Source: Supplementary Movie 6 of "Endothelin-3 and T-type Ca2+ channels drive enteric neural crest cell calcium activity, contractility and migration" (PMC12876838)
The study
The authors image calcium in enteric neural crest cells, which colonise the gut and form its nervous system, in explanted mouse embryonic guts. They use drugs to test which signals and ion channels affect calcium activity, migration and contractility.

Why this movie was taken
It belongs to the drug tests on T-type calcium channels (CaV3.1, 3.2, 3.3). Three compounds are named on the title card: Z944 (blocker of all three), ascorbic acid (used as a CaV3.2 inhibitor) and SAK3 (CaV3.1 and CaV3.3 agonist). The matching figure uses E11.5 guts at the ileo-cecal junction; the movie's caption does not give the stage. GCaMP6f, expressed in neural crest cells, is shown in grey and brightens when calcium rises. Spinning-disk imaging, x10, normally 1 frame per second. Text cards and on-screen labels give the condition; the last frame reads SAK3 10 µM, 05:58 min:sec. Whether the clock restarts between sequences is not known. Scale bar 100 µm.

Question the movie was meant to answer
Does calcium activity in these cells change with each compound, and if so how?

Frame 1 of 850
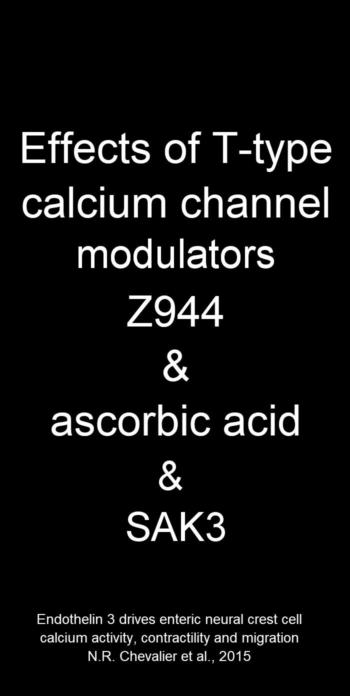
Enteric neural crest cells migrate into the embryonic gut as a connected network of chains within the mesenchyme, proliferating and later differentiating into the neurons and glia of the enteric nervous system. Here they carry GCaMP6f, so each rise in cytosolic calcium should make a cell brighten, while the unlabelled mesenchyme and epithelium around them stay dark.

In excitable and immature cells generally, T-type channels (CaV3.1 to 3.3) open at small depolarisations near rest and then inactivate quickly. They could therefore trigger spontaneous transients, perhaps amplified by calcium release from internal stores. Receptor-driven store release could also produce transients without them, and that is the alternative the drugs help to test. If T-type entry matters, Z944 should reduce the activity. A loss with ascorbic acid would point towards CaV3.2, though its redox action makes it less selective, and a gain with SAK3 would suggest that CaV3.1 or CaV3.3 is present and can be recruited. Calcium could in turn feed actomyosin contractility and migration.

The state of the cells is still unknown: this frame is only a title card naming the three compounds, with no tissue in view. Baseline activity before each drug will be the essential reference.

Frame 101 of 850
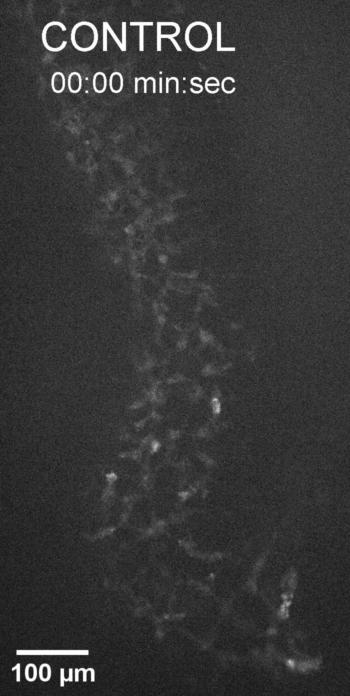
Before any drug, the neural crest cells already form a connected network along the gut, and most of them appear to sit near resting calcium: GCaMP6f shows their bodies and linking processes only dimly. A handful are much brighter, singly or in small clusters, while their neighbours stay dim, so calcium is not raised synchronously across the network at this instant. That would fit cell-autonomous transients, with T-type entry or store release as possible triggers. However, one time point (control, 00:00) cannot separate a transient from a cell that is persistently bright because of high reporter expression, focal position or poor health.

The network is denser at one end and opens into sparse, elongated strands at the other, and the brightest cells lie mostly in this looser half. The strands may lie closer to the migration front, but no movement is visible yet to show direction. Cells that brighten and fade over the coming seconds will define the baseline.

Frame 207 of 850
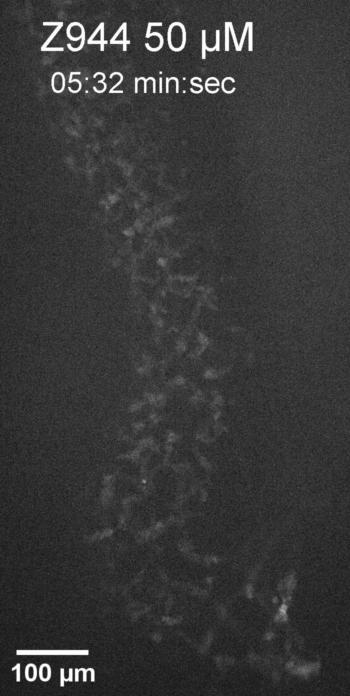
Under control conditions the neural crest cells fire brief, local calcium transients: single cells or small groups brighten, fade after about 12 seconds on average, and others take over. Neighbours mostly stay dim, so the firing is asynchronous and not a network-wide wave. About 30 transients start each minute, with no decline over the three minutes, in the dense part of the network as well as slightly more often in the looser half. One cluster at the looser end keeps a high baseline throughout and is probably not a transient, though it flares briefly within that.

About two minutes are missing between the end of control (02:56) and the first view in Z944 (05:00), so the drug's onset is not seen. From 05:00 the network is already much quieter: one compact cell on the flank of the middle part fades over the first seconds, the bright cluster persists, and by 05:32 almost no other cell stands out beyond small points. This is what losing T-type entry as a trigger would predict, although half a minute is short and 50 µM is high enough that effects on other channels are possible (1 µM is used on recombinant channels, PMC7196644). The cells remain in place and at nearly the same resting brightness, so a loss of focus or of reporter does not explain the quiet.

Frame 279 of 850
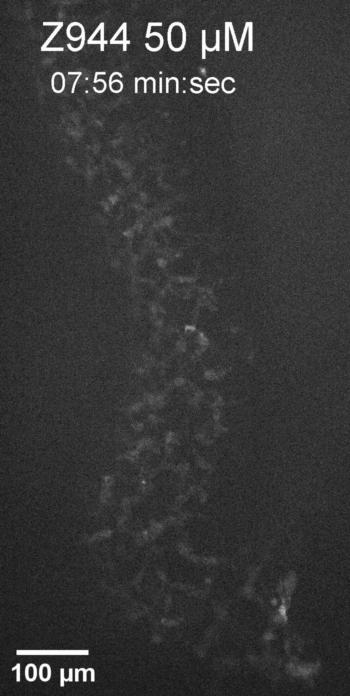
Under Z944 the neural crest cells stay mostly quiet but not silent. Over nearly two and a half minutes, one or two cells at a time brighten and are dim again within about 24 seconds, at sites scattered from the dense part of the network to its looser end. At 07:56 one small cell midway along the network stands out, while the bright cluster at the looser end persists. The continued sparseness makes a chance lull at 05:32 less likely, and supports Z944 reducing how often cells fire.

The cells that still fire can brighten strongly, so the reporter works and they can still raise calcium. This would fit T-type entry making a transient more likely to start, with the remaining events coming from store release, other calcium channels or incomplete block. Rundown over time is not excluded without a washout or vehicle control. The network keeps its layout, with no clear migration, though this interval is short for that.

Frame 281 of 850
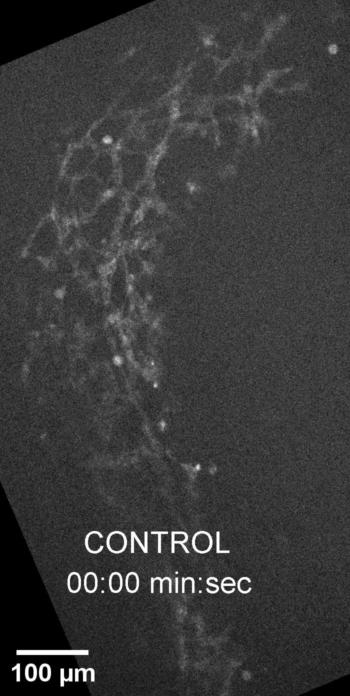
The neural crest cells here belong to a different preparation, or at least a different region: the network has a new layout and the clock restarts at 00:00 under control, so this is a fresh baseline and not recovery from Z944. Without a washout, the quieting in the first sequence remains open to rundown.

These cells form long, thin chains that branch and enclose cell-poor loops at one end, crowd together midway, then narrow to a sparse strand. Some of the longest threads could be neurites of early differentiating neurons, which are present among migrating crest cells at this age in other work, but GCaMP6f cannot identify them. Most of the network is evenly dim, suggesting near-resting calcium. A few compact, round cells are brighter, some isolated from the chains. They may be firing, or be persistently bright because they are rounded up or unhealthy, so only those that fade should count as active before the next compound.

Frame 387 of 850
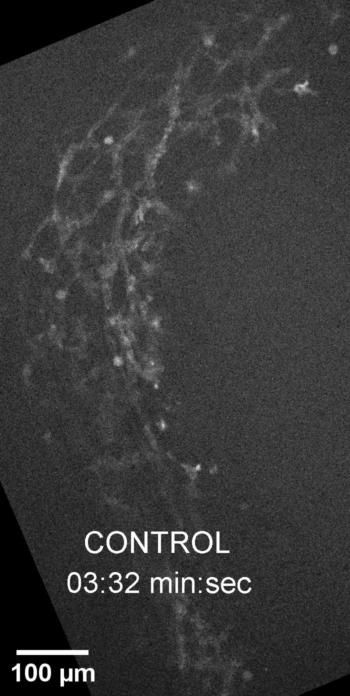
The neural crest cells in this preparation fire spontaneously, giving the baseline for the next compound. Over three and a half minutes, different cells brighten in turn: some in the crowded middle, one in the narrowing strand, a very bright star-shaped cell at the looped end (01:44), and now a branched cell at a chain tip. Roughly 18 transients start per minute, most lasting about 12 seconds, while neighbours stay mostly dim, so these are asynchronous with no sign of a spreading wave.

One elongated cell in the lower crowded middle is the most excitable. It is silent for two minutes, then fires at 02:08, again within about 10 seconds, and at 02:52, 03:04 and 03:20. In several of these bouts calcium also rises, within one 4-second view, along a thin process reaching about 150 µm from the cell. Such repeated, extended firing would suit an early neuron with a neurite, through membrane entry, store release or both; GCaMP6f does not identify the cell type.

The compact round cells and the bright pair beside the narrow strand barely change, so they do not count as active; their brightness may reflect poor health or high reporter expression. The chains keep their layout, with no clear migration.

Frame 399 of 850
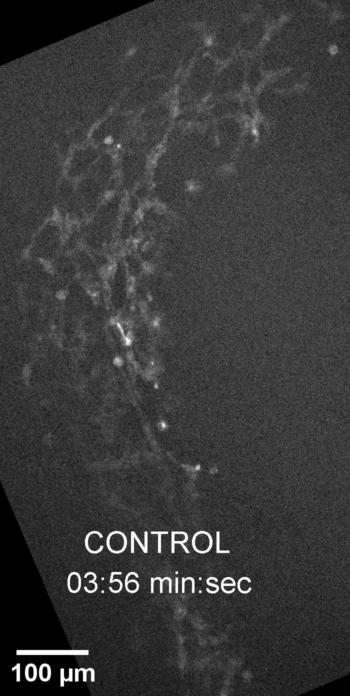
The neural crest cells keep firing one after another under control, and single transients can be followed from rise to fall. The branched cell at the chain tip fades to near resting calcium over roughly 12 seconds. Small cells in the upper part of the crowded middle then brighten around 03:44 to 03:48 and dim again. By 03:52 the repeatedly firing elongated cell further down lights up once more, from a dim state within 4 seconds, about half a minute after its last bout, and it is already fading at 03:56. Another cell above it flashes at 03:52 only, while most neighbours stay dim, so the pairing may be coincidence.

In the elongated cell, calcium rises in both the body and a straight process about 35 µm long, with the fainter thread beyond it again briefly visible. Its shape, fast onset and return to the same path each time would suit an early neuron or excitable progenitor admitting calcium through voltage-gated channels, T-type included, but a store-release wave could also cross that distance in 4 seconds. The chains hold their layout, so these changes are in calcium and not migration.

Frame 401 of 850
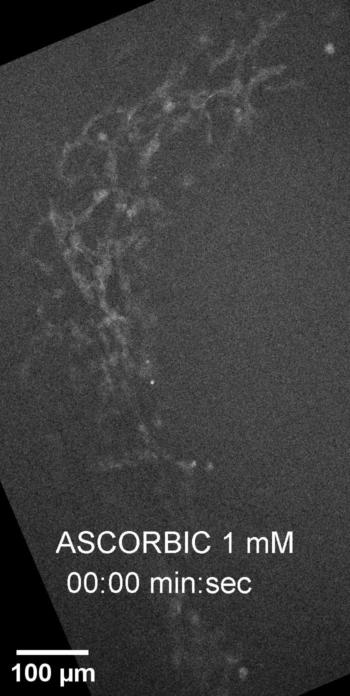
The same neural crest network is now in 1 mM ascorbic acid, and at 00:00 no cell shows the strong calcium rise seen in the elongated cell at the end of control. That cell is no longer distinct, and most chains sit dimly near resting calcium. In other work ascorbate inhibits CaV3.2 by metal-catalysed oxidation of a histidine particular to that isoform, so fewer transients are expected if this channel triggers them. One instant cannot show that, because control also had quiet moments.

The looped chains, crossing strand and bright pair beside it identify the preparation, but several chains have shifted or changed in sharpness. The clock restarted, so an unknown gap probably allowed some cell movement, tissue drift or refocusing. The whole network has dimmed relative to the surrounding tissue, not only the compact round cells: the bright pair, which never fired in control, has lost about half its signal, and one round cell beside the narrow strand has vanished. Because silent cells dim as well, while the cell-free background is slightly brighter, a shift in focus or depth is at least as likely as a fall in resting calcium. Firing over the next minutes, judged against this dimmer signal, is the useful comparison.

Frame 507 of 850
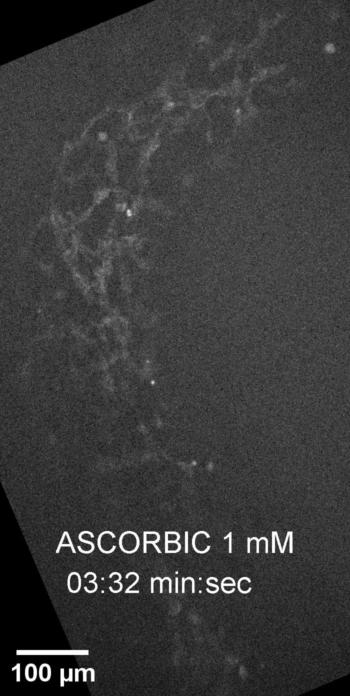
The neural crest cells still fire in 1 mM ascorbic acid, so the drug has not abolished their calcium transients, but they fire less. In the first 80 seconds only a few weak, small events appear. The elongated cell of the lower crowded middle, the repeat firer of control, then lights up at 01:24 and again at 01:32, with calcium rising along the same thin process of about 150 µm. It fires further at 02:00, around 02:20 to 02:24 and at 02:44 to 02:56. At 02:24 a second thread beside it, over 200 µm long and ending in a compact cell, is high in calcium too. An elongated cell in the looped end fires around 02:48 to 02:56, a curved strand there earlier (02:04 and 02:16), and a compact cell with its neighbour brighten at 03:32.

The most excitable cell therefore continues in bouts 20 to 40 seconds apart, its rises about three quarters as high as before. If CaV3.2 is inhibited, these events could start through CaV3.1, CaV3.3, other calcium channels or store release; incomplete block is equally possible. Over the network, transients start roughly half as often as in control, or about 40% less often after allowing for the dimmer signal, mainly because cells elsewhere fall quiet. Time-dependent rundown and focus remain possible causes. The chains keep their layout, and the bright pair beside the narrow strand persists without clear transients.

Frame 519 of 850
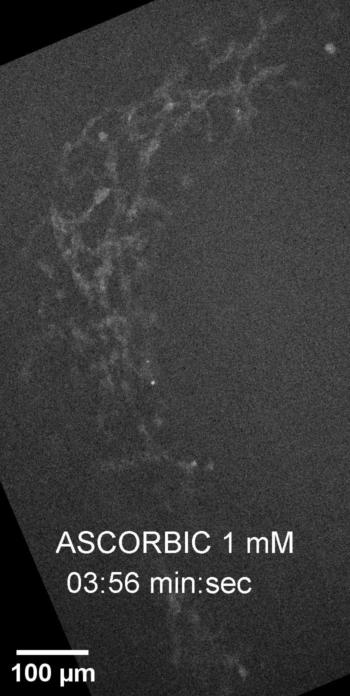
Neural crest cells in ascorbic acid still produce fast, extended calcium transients. The two compact neighbours lose their calcium rise within about 8 seconds. Meanwhile, at 03:40, the repeatedly firing elongated cell in the lower crowded middle brightens again. At 03:44 calcium is high along a separate thin, winding line running close past it, about 200 µm or more end to end, with a compact cell bright at its lower end. By 03:48 most of the line has faded, and the network is quiet to 03:56.

This line follows the same course as the thread that lit at 02:24, so the same process and cell are firing repeatedly. On both occasions the neighbouring elongated cell was firing just before or with it, which could reflect contact between them or coincidence. The near-simultaneous rise would suit an electrical event in a neurite opening voltage-gated channels, perhaps CaV3.1, CaV3.3 or high-voltage types. A fast store-release wave or transmission along aligned cells remains possible, as 4-second views cannot resolve direction. Whatever CaV3.2 block was achieved, it has not prevented such events. The chains and the bright pair beside the narrow strand stay in place.

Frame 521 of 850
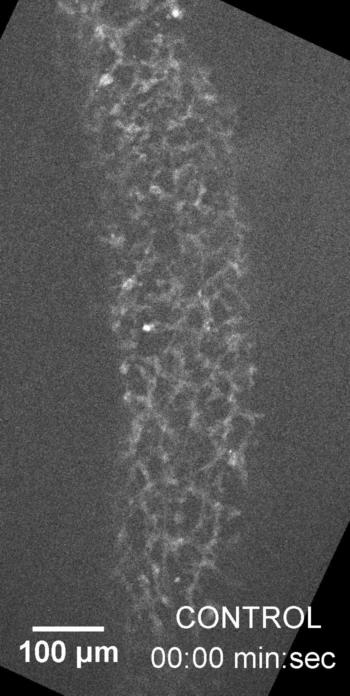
The neural crest cells now belong to a third preparation or region, at the start of its own control (00:00), presumably the baseline for SAK3. The ascorbic acid sequence ended without a washout, so whether its lower firing rate was due to the drug, to time or to the dimmer image remains open.

Here the cells form a closely knit mesh about 180 µm wide, their bodies and processes enclosing gaps of roughly 30 to 50 µm, probably filled by unlabelled mesenchyme. In other work, such a continuous mesh is typical of gut already colonised behind the front, whereas sparse chains lie nearer to it.

Most cells are evenly dim, consistent with near-resting calcium. One compact cell midway and a few others towards the upper end are much brighter, but only fading would show that they are firing. SAK3 enhances CaV3.1 and CaV3.3 currents, so more frequent transients would suggest that these channels are available; little change would fit their scarcity or reliance on CaV3.2 or stores.

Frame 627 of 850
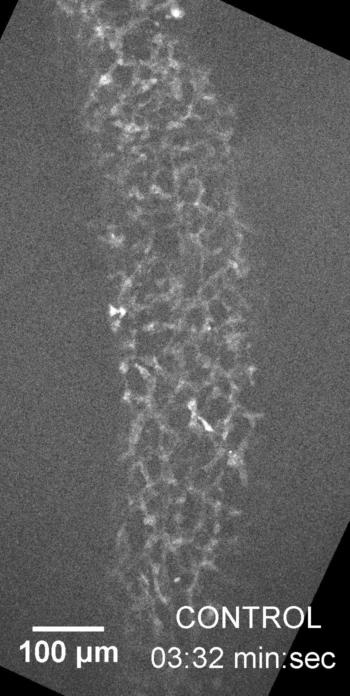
The neural crest cells in this mesh fire spontaneously, so SAK3 will be tested against an already active baseline of about 22 transients per minute. The compact midway cell that was bright at 00:00 is dim by 00:36, which makes it a transient, and it fires again around 01:56. Different cells take over in between: one on each flank at 00:36, a few weakly at 01:12, few at 01:44, then several at 02:24 and 03:32. Most of the mesh stays near resting calcium, with no wave spreading despite the many contacts. The bright cells at the upper end mostly hold their level, though one flares slightly around 01:40.

At 00:40 a cell about 55 µm long fires together with a thin, branching process that winds some 300 µm down the mesh, all within one 4-second view; the cell fires again at 02:40. This probably marks an early neuron filling its neurite with calcium.

One compact flank cell stays high for most of 00:12 to 01:04 and rises again around 02:24, so firing can also be prolonged and repeated. A neighbour about 40 µm away joins it only at 01:00, late in the first rise, and with it at 02:24. Any coupling, perhaps through gap junctions or a shared signal, is therefore not obligatory. The mesh keeps its layout.

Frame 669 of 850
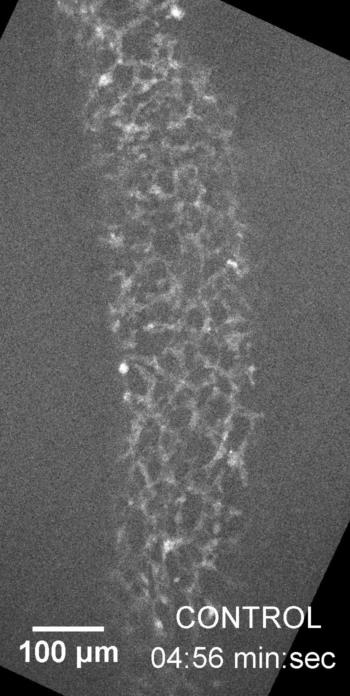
The neural crest cells keep firing at a broadly steady, asynchronous pace, with different cells taking over and no rundown across nearly five minutes of control. That slightly weakens rundown as an explanation for the quiet under Z944, though this is another preparation.

Most calcium rises are brief. The elongated cell and the flank cell active at 03:32 are dim by 03:44, when a thin process roughly 70 to 80 µm long brightens faintly. A curved cell in the lower mesh fires at 04:00 and is dim by 04:16, as a branched cell on the opposite flank lights up, at a place that also fired at 02:20. At 04:04 the cell with the 300 µm branching process fires again, and calcium retraces the same path, so this is a fixed process of one cell and not a wave wandering through the mesh. The compact flank cell with the long first rise instead climbs from about 04:32 and stays high to 04:56, a second prolonged rise; its neighbour fired alone at 04:12. Differences in membrane entry, store release or calcium clearance could explain such variety.

One bright upper-end cell flares more strongly here, from about 03:36 to 04:04, so it probably fires from a high baseline. The mesh itself stays in place.

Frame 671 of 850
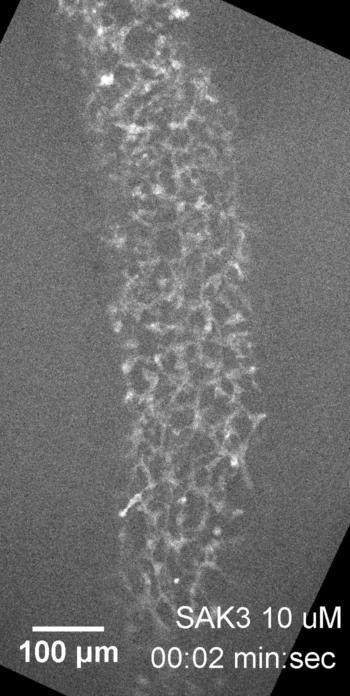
The same neural crest mesh is now in 10 µM SAK3, and it is not firing en masse at the start: one elongated flank cell, about 40 µm long and dim at the end of control, is clearly high in calcium along its length. Two small compact cells in the lower mesh are also brighter. The flank cells lit at 04:56 have faded, so firing still appears asynchronous.

SAK3 enhances current through T-type channels and need not open them itself, so cells may still need their own depolarisation to fire. More frequent or larger transients over the coming minutes would therefore be the telling response.

Many bodies and links across the mesh also look brighter and crisper. A slight rise in resting calcium is possible, but the restarted clock hides an unknown gap, and refocusing could do the same. The mesh is recognisably the same, with slightly altered links, so cell-by-cell comparison with control remains largely possible.

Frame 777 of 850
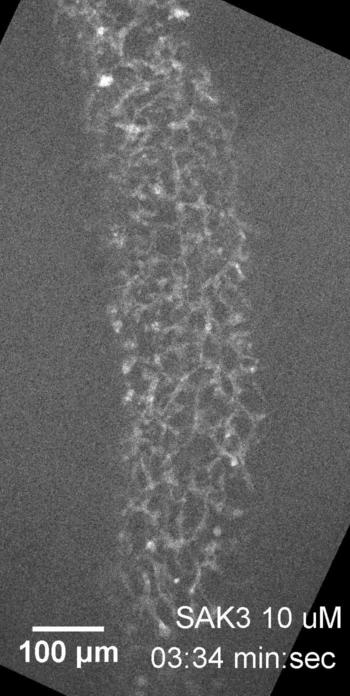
In SAK3 the neural crest cells fire much more often than in their own control, while staying asynchronous. Over these three and a half minutes transients start about two and a half times as often, the rise is already present in the first minute, and it is spread across the middle and lower mesh, including places that were silent before. The elongated flank cell active at the start fades within about 8 seconds. Scattered cells fire together around 01:02 to 01:14, when some eight are high in calcium at once, including a star-shaped cell in the lower mesh. The mesh is briefly quiet near 01:50. At 02:22 several cells on one flank are high, with a straight process about 50 µm long nearby, and adjacent flank cells light up again at 03:06.

Such busy moments are about what independent cells firing at this higher rate would produce, so they need no coupling. More frequent starts without a sustained surge fit SAK3 enlarging T-type current, so that small depolarisations reach threshold more often, and suggest that CaV3.1 or CaV3.3 is available. Transients are if anything shorter (about 8 seconds against 12), so clearance still works.

The general brightness at SAK3 onset has not lasted, and the cell-free background has dimmed too, so raised resting calcium is now less likely. The mesh contrast matches control, so sharper focus does not explain the extra firing. The mesh keeps its layout, although some links look straighter, from remodelling or focus.

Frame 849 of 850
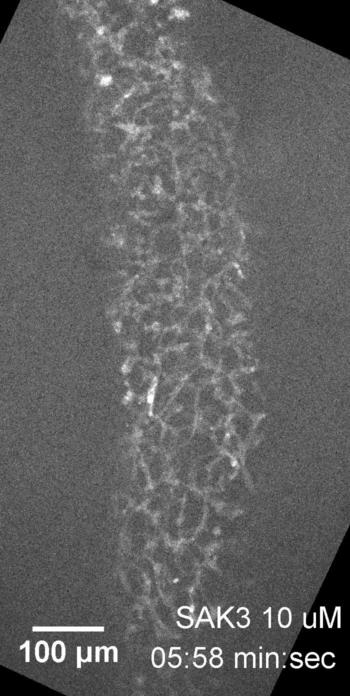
The neural crest cells keep firing at the raised rate to the end of SAK3, about two and a half times control, with no build-up of calcium or wave through the mesh. Among many small events, two compact cells fire far apart at 03:58, an elongated cell near the lower end at 04:22, and a compact cell and a long flank cell together at about 04:30. A branched cell follows at 04:46, a short spindle at 05:10, two adjoining flank cells at 05:34, and an elongated cell about 50 µm long at 05:58. Most rises are gone within about 8 seconds. Busy moments recur, as around 04:30 and 05:26, but neighbours do not fire together more often than chance predicts.

The sustained increase, with network contrast unchanged, suggests that CaV3.1 or CaV3.3 can be recruited and helps to set how often cells fire. In other work CaV3.1 transcript rises in these cells between E11.5 and E14.5 (PMC4370736). At 10 µM other targets are possible, and without a vehicle control or washout the drug exchange itself cannot be excluded; rundown would act the other way. Together with the quiet under Z944, the two drugs move firing in opposite directions, as T-type entry helping to start transients would predict. The mesh holds its layout throughout.

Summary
Enteric neural crest cells form a connected network in the gut, and GCaMP6f shows that they fire brief, asynchronous calcium transients. Single cells or small groups light up and fade, typically within about 12 seconds, while most neighbours stay dim and no wave spreads. T-type entry or store release could start these events.

In the first preparation, control firing (00:00 to 02:56) gives way to sparse activity in Z944, already at its first view two minutes later (05:00 to 07:56), but the remaining cells can still brighten strongly. In the second, control cells fire in turn (00:00 to 03:56). In ascorbic acid only weak events appear for the first 80 seconds, then an elongated cell that also fired repeatedly in control resumes at 01:24, and threads up to about 200 µm long light up at 02:24 and 03:44. In the third, a tight mesh fires steadily throughout control (to 04:56), then clearly faster in SAK3 (to 05:58). The networks largely hold their layout within each sequence, so the visible changes are in calcium and not migration.

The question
Yes, activity changes with each compound, most clearly for Z944 and SAK3. Counted the same way before and after, transient starts fall from about 30 to 5 per minute in Z944 and rise from about 22 to 55 per minute in SAK3. Network contrast hardly changes in either case, and control rates show no rundown. The opposite shifts support T-type entry helping to start transients, and the rise suggests that CaV3.1 or CaV3.3 can be recruited.

Ascorbic acid lowers the count from about 18 to 7 per minute without abolishing firing. The network is also dimmer there, and allowing for its lower contrast the drop is nearer 40%, so a contribution of CaV3.2 is likely but less secure. All three comparisons show one preparation each, with 4-second sampling here and no washout or vehicle control; high doses (Z944 50 µM, SAK3 10 µM) leave off-target effects possible. In other work T-type block with mibefradil did not alter migration of these cells (PMC4370736), so what the calcium does for migration is not settled here.

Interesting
First, a few cells fire repeatedly together with a long thin process. One in the second preparation fires in bouts from 02:08 in control and carries on in ascorbic acid; one in the mesh control fires at 00:40, 02:40 and 04:04, with a branched process of about 300 µm that retraces the same path at 00:40 and 04:04. These may be early neurons. I am confident of the events, less of the cell type: a companion movie of the study shows Tuj1 strands of similar length, but its title card says that transients register with Sox10, so most firing cells are probably progenitors. Tetrodotoxin did not change overall activity at E11.5 (PMC11363105), so it should be tested on these long cells alone, with Tuj1 staining and faster imaging.

Second, cells fire independently even in the tight mesh. Cells 50 to 200 µm apart do not start together clearly more often than in time-shuffled data, in control or in SAK3, so the grouped moments in SAK3 need no coupling. Direct neighbours are harder to judge because touching events merge; a gap-junction blocker would test them.

Third, the ascorbic acid network is dimmer than its control, by about a quarter to a third. The bright pair that never fires dims too and the background is slightly brighter, so a focus or depth shift is at least as likely as lower resting calcium. A calcium-insensitive co-marker, z-stacks and a vehicle control would separate them.

